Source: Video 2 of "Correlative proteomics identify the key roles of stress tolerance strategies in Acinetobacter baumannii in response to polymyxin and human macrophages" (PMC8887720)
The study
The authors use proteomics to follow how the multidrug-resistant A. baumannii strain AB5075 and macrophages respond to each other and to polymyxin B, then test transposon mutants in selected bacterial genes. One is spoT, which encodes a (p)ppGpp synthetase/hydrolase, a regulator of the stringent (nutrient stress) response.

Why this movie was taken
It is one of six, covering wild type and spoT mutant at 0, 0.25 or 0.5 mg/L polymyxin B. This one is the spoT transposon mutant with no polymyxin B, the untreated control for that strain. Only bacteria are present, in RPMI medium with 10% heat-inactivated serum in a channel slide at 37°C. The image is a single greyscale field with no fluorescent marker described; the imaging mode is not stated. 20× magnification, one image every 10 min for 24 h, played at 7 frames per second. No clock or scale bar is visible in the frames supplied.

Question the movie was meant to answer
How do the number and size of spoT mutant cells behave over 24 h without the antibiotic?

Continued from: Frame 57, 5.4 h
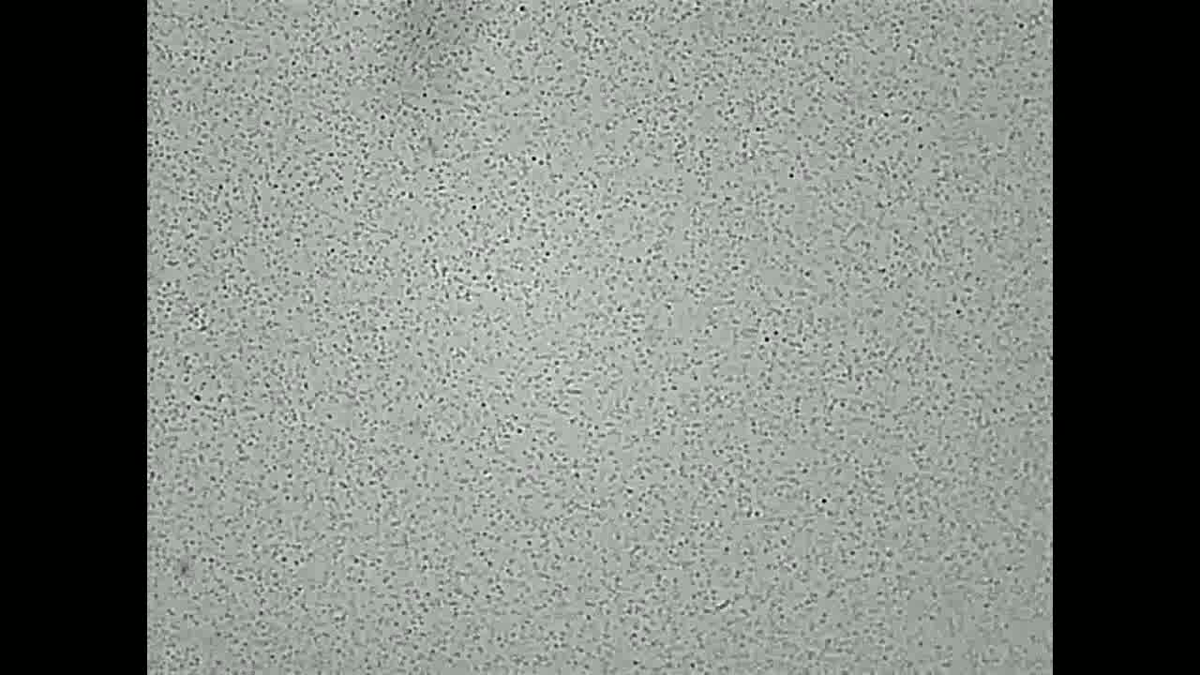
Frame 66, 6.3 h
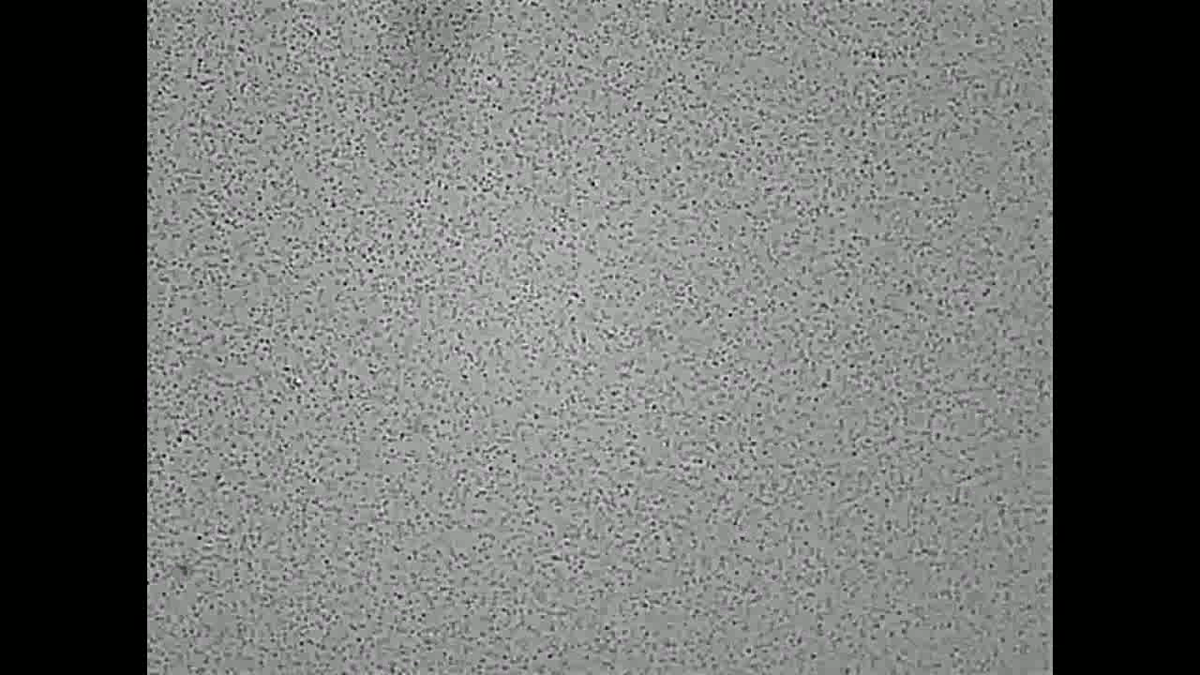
The *spoT* mutant population is still adding cells, slowly. Over about 50 minutes the tiny ovals become visibly more closely packed, and most of the gain appears from about 5.8 h onward. The increase looks moderate, well short of the roughly 2.5-fold rise a 40-minute doubling would give. The "plateau" in my earlier notes is therefore better read as slow net growth than as arrest. Continued division on dwindling oxygen or nutrients would explain it, though suspended daughters settling into focus could contribute, and sharper contrast may reveal cells that were faint before.

Typical cell size shows no clear change, so new cells are probably dividing at about the same small size, with elongation and division roughly balanced. No long bodies stand out now, which again argues against a spreading division block. A few tight little clumps at 6.2 h are not evident in the same places one step later, so they were probably brief contacts or drifting aggregates rather than founding microcolonies.

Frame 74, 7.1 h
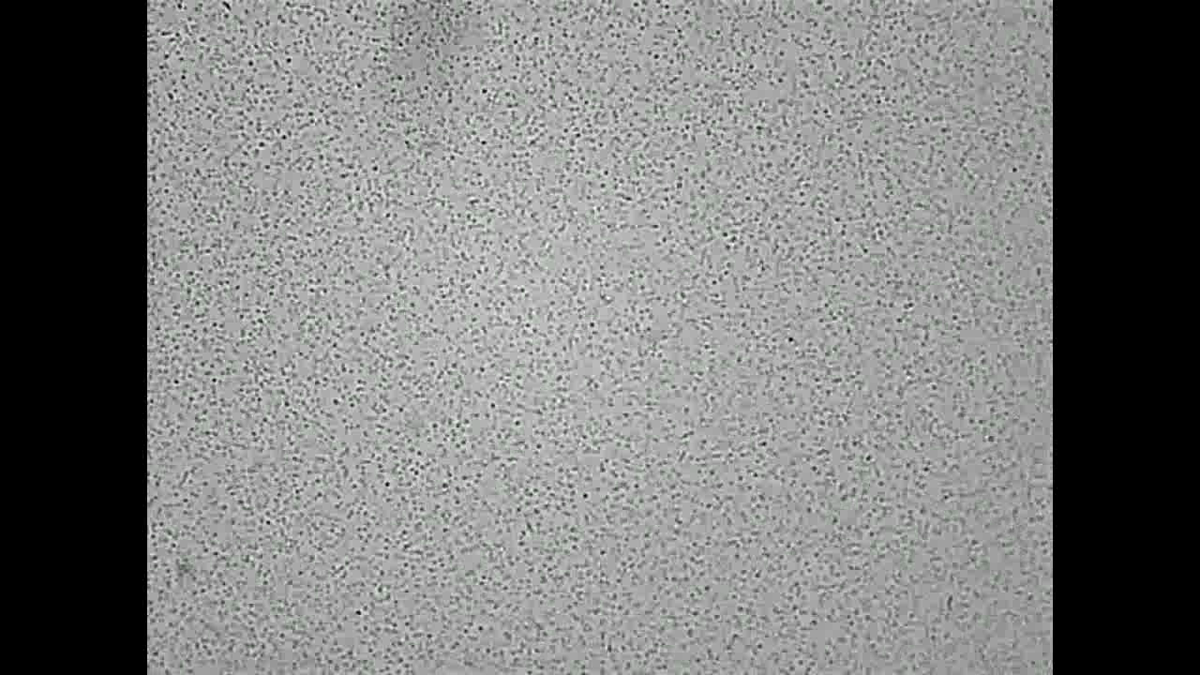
The *spoT* mutant population shows no clear net gain in the focal plane over about 50 minutes, so the rise seen up to 6.3 h did not continue at a visible pace. Cell density varies between images with contrast but ends where it began. Growth is probably slow and limited by oxygen or nutrients, although daughters suspended above the plane, or overlapping in this crowded layer, could hide some division. There is no widespread loss of cells either, which gives no sign that lysis is offsetting division.

Nearly all cells remain small ovals with a few short rods, so there is no measurable change in size; the remaining elongation and division still appear roughly matched. One small elongated or clumped body appears in a single image at 6.6 h and is gone in the next, so it was probably a filament or aggregate drifting through the plane, with no sign that it attached. Such bodies are still rare. No microcolonies form, consistent with daughters dispersing after division.

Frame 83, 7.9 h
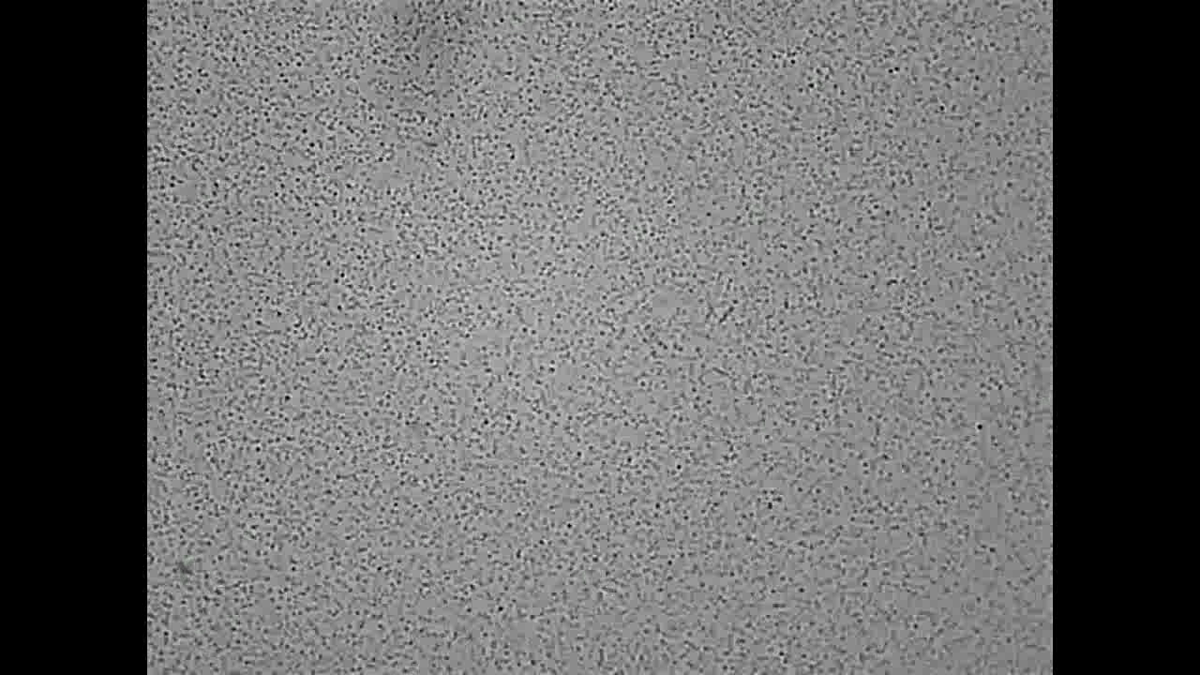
The *spoT* mutant population is slowly adding cells again. Over about 50 minutes the tiny ovals pack moderately closer, most visibly from 7.5 h, well short of a 40-minute doubling. Some cells are probably still dividing on limited oxygen or nutrients, though suspended daughters settling into focus could contribute. Most cells stay very small; their slightly finer look at 7.9 h is too close to the resolution limit to count as shrinkage.

A small group of long bodies, probably filaments or unseparated chains, appears at 7.5 h. A similar group lies farther along nearly the same line at 7.7 h and again at 7.9 h. If it is one group, steady transport by slow medium flow would explain this better than random Brownian motion, although stage drift is possible. These bodies remain rare.

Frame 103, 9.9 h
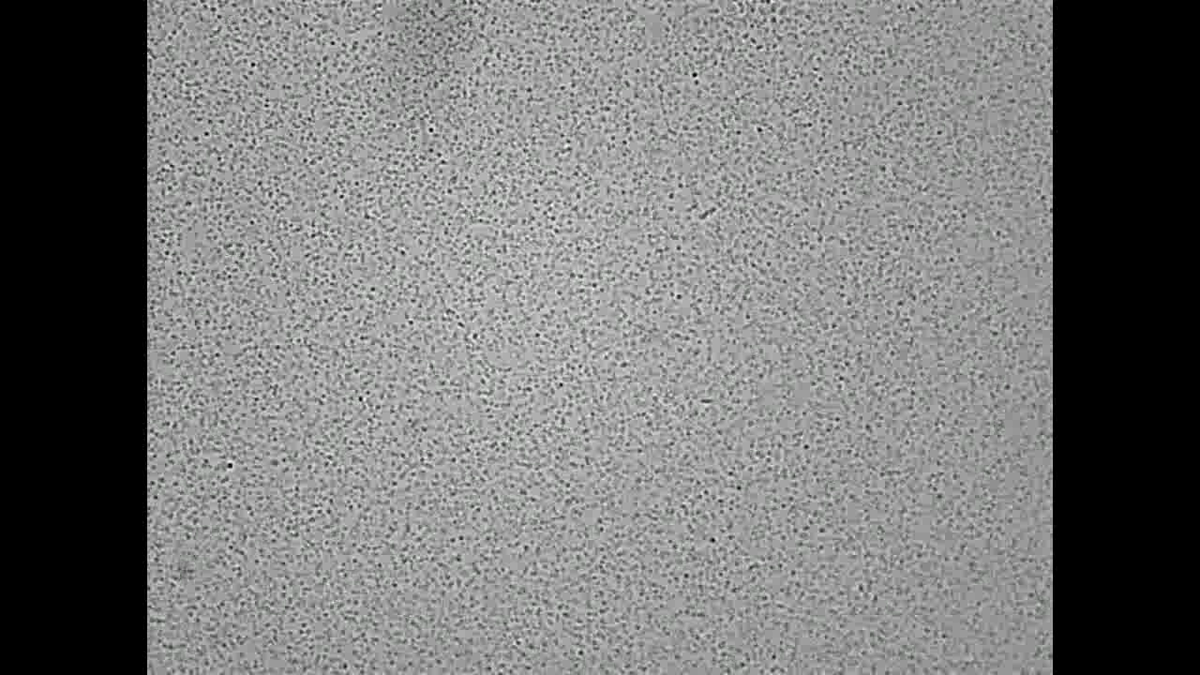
The *spoT* mutant population is in very slow net growth. Over two hours the tiny ovals become at most modestly more crowded, where a 40-minute doubling would have given an eightfold rise. Oxygen or nutrient limitation is still the likely brake, though suspended daughters and overlap in this crowded layer hide some division. Cell coverage persists without large gaps, giving no sign of widespread lysis. The fainter, finer cells at 9.9 h coincide with weaker contrast, so they do not establish further shrinkage.

One or a few long bodies, probably filaments or unseparated chains, recur along nearly the same line. If they are one group, they continue in the earlier direction until about 8.6 h, then reverse and move back through 9.9 h, changing orientation on the way. This weakens my earlier suggestion of steady flow: changing medium currents or stage drift, with free rotation, fits better. Such bodies remain rare, so most of the population still produces short, separate cells.

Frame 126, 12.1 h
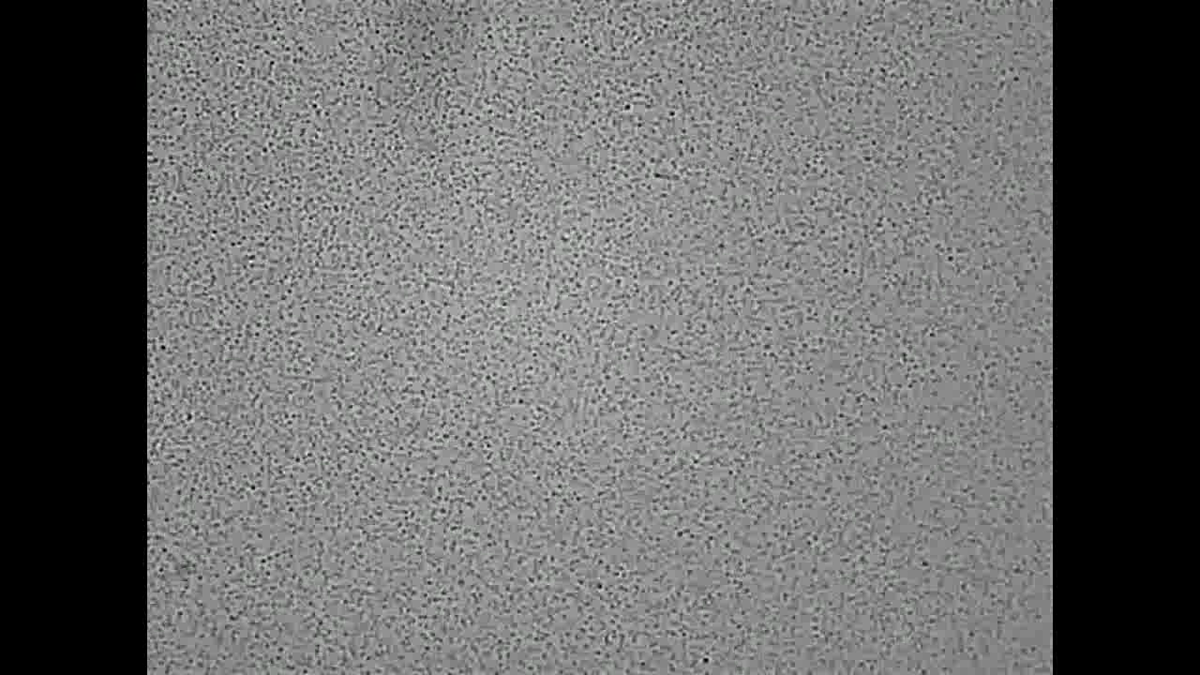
The *spoT* mutant population shows no clear net growth over these two hours. The small ovals remain crowded to a similar degree, and small differences between images come and go with contrast and focus. Division is probably slow or stopped as oxygen or nutrients run down, which would fit approach to stationary phase, but overlap and suspended daughters make this layer a poor gauge of total numbers. Nothing suggests widespread lysis, and there is no measurable change in size, since the softer cells at 12.1 h accompany weaker contrast.

Two long bodies, probably filaments or unseparated chains, recur some distance apart. The more persistent one keeps moving in the earlier return direction until about 11.3 h, then reverses again, changing orientation; its companion turns back at about the same time and travels the same way. Reversal in step supports changing currents or stage drift over directed motility. Both persist without obviously breaking into short cells, so division or separation may be stalled in these rare bodies, but not in the population as a whole.

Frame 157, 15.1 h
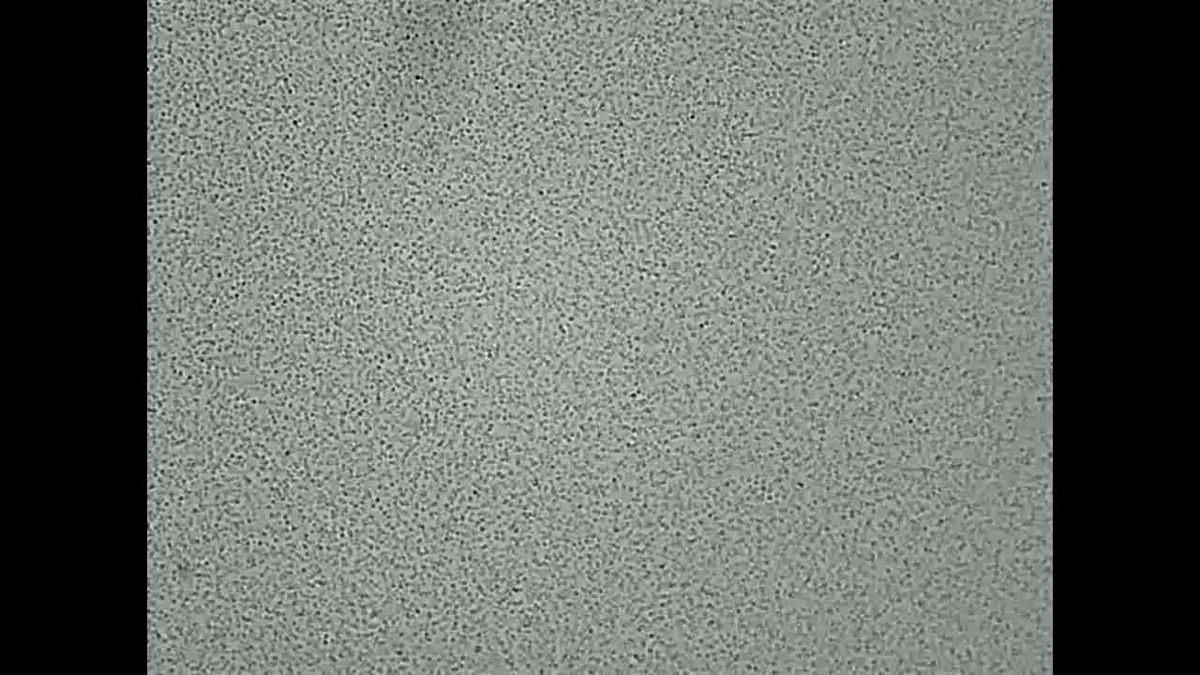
The *spoT* mutant population shows at most a slight net gain in the focal plane over these three hours. Small ovals cover the field only about 5% more densely at 15.1 h than at 12.1 h, and brief differences in packing come and go with contrast. In a layer this crowded, overlap is so common that even a full doubling would probably raise the number of distinct cells by only about a fifth. Most cells are therefore likely growing slowly or near stationary phase, limited by oxygen or nutrients, but slow division is not excluded.

The layer also persists without widening gaps, so there is no sign of mass lysis. *A. baumannii* unable to make (p)ppGpp survives starvation poorly (PMC12742793); a mutant in its degrading enzyme would be expected to retain or exceed normal levels, and this one at least avoids obvious collapse, though its (p)ppGpp level and viability are unknown. Typical cell size is not measurably different.

Neighbours still rearrange without microcolonies forming, so many cells probably remain unattached. The long body seen at 12.1 h no longer stands out. It may have drifted away, lost focus or separated, and there is no sign that such bodies are becoming commoner.

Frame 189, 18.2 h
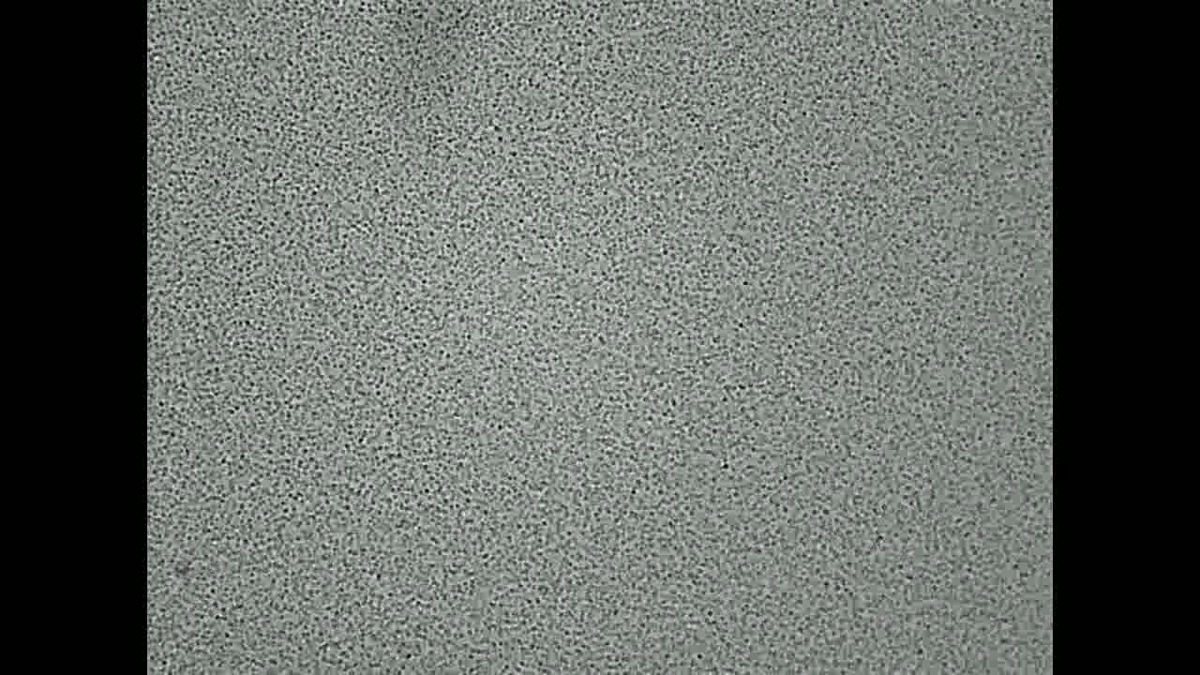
The *spoT* mutant population becomes gradually denser in the focal plane over these three hours. The number of distinct small ovals rises by about a fifth, stepwise through the interval rather than only at 18.2 h, and slightly less light passes through the field, as a thicker suspension would cause. Because overlap hides so many cells at this density, a rise of this size could mean anything from a fifth more cells to about a doubling. Some cells are probably still dividing on residual oxygen or nutrients; non-dividing cells settling onto this layer, or a slow focus change, would look much the same.

The layer stays continuous, so starvation is not causing obvious mass lysis, although dead but intact cells would go unnoticed. Cells remain short and separate, and any change in size would be below what this image can resolve. No long bodies stand out, which again suggests that failed division or separation stays rare. Neighbours still rearrange without forming microcolonies, so many cells are probably still unattached even at this density.

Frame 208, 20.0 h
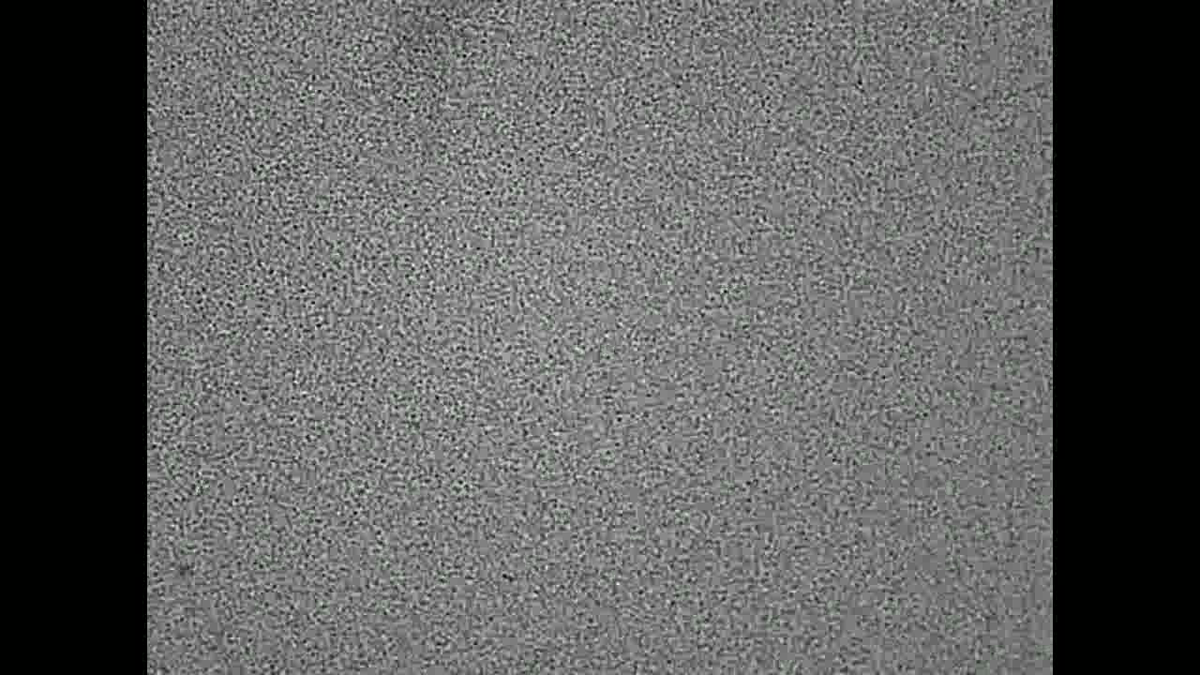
The *spoT* mutant population remains very densely packed, and the slow gain seen by 18.2 h continues at most slightly over these two hours. Distinct small ovals become a few per cent commoner on average, and the crispest view, at 19.8 h, is the most crowded so far. Cells must overlap at several depths, so this count understates any further division, and settling would look the same.

From 19.8 h less light begins to pass through the field. More cells scattering light through the depth of the channel would do this, but a lamp or focus change is not excluded. The soft texture at 19.7 and 20.0 h is a loss of focus: the image between them is crisp, so the blur reports neither shrinkage nor death. Mass lysis should probably open gaps, and none appear, though lysis of scattered cells would be missed.

No obvious filaments or microcolonies form, so a late, widespread division block is unlikely. Individual cells overlap too much for a reliable size or total count.

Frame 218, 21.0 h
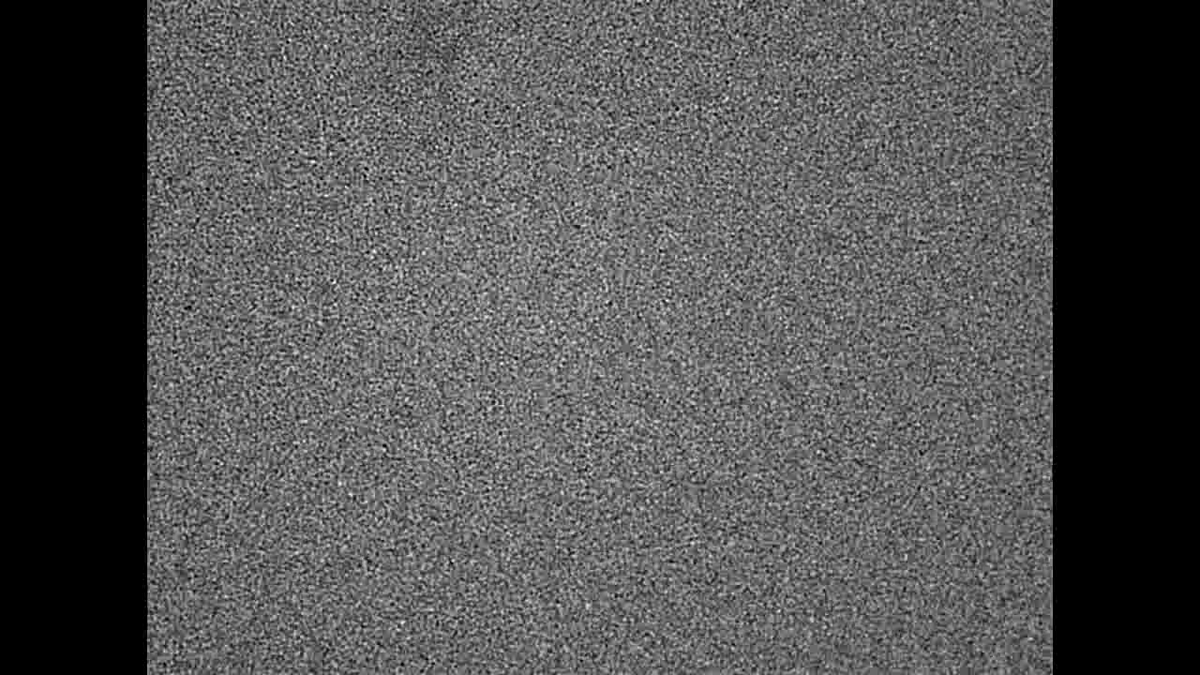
The *spoT* mutant culture seems to be thickening during this hour. Light passing through the field falls steadily by about an eighth, and the layer changes from separable dark ovals to a finer, more contrasted texture. More cells stacked at several depths, from slow division or from settling, would explain both. A lamp or focus change could also contribute, so this is not proof of renewed growth. Distinct dark spots stop rising after about 20.3 h, but the layer is now too crowded for that count to follow real numbers.

Densely packed cells stand out again from 20.2 h, so the softening at 20.0 h was an imaging effect, not shrinkage or loss of cells. The layer stays continuous through 21.0 h with no widening gaps, which argues against mass lysis after many hours at high density; scattered deaths, or dead but intact cells, would be missed. The very fine grain at 21.0 h can come from overlap and is not evidence of smaller cells. No filaments or microcolonies emerge, so a late, widespread failure of division or separation remains unlikely.

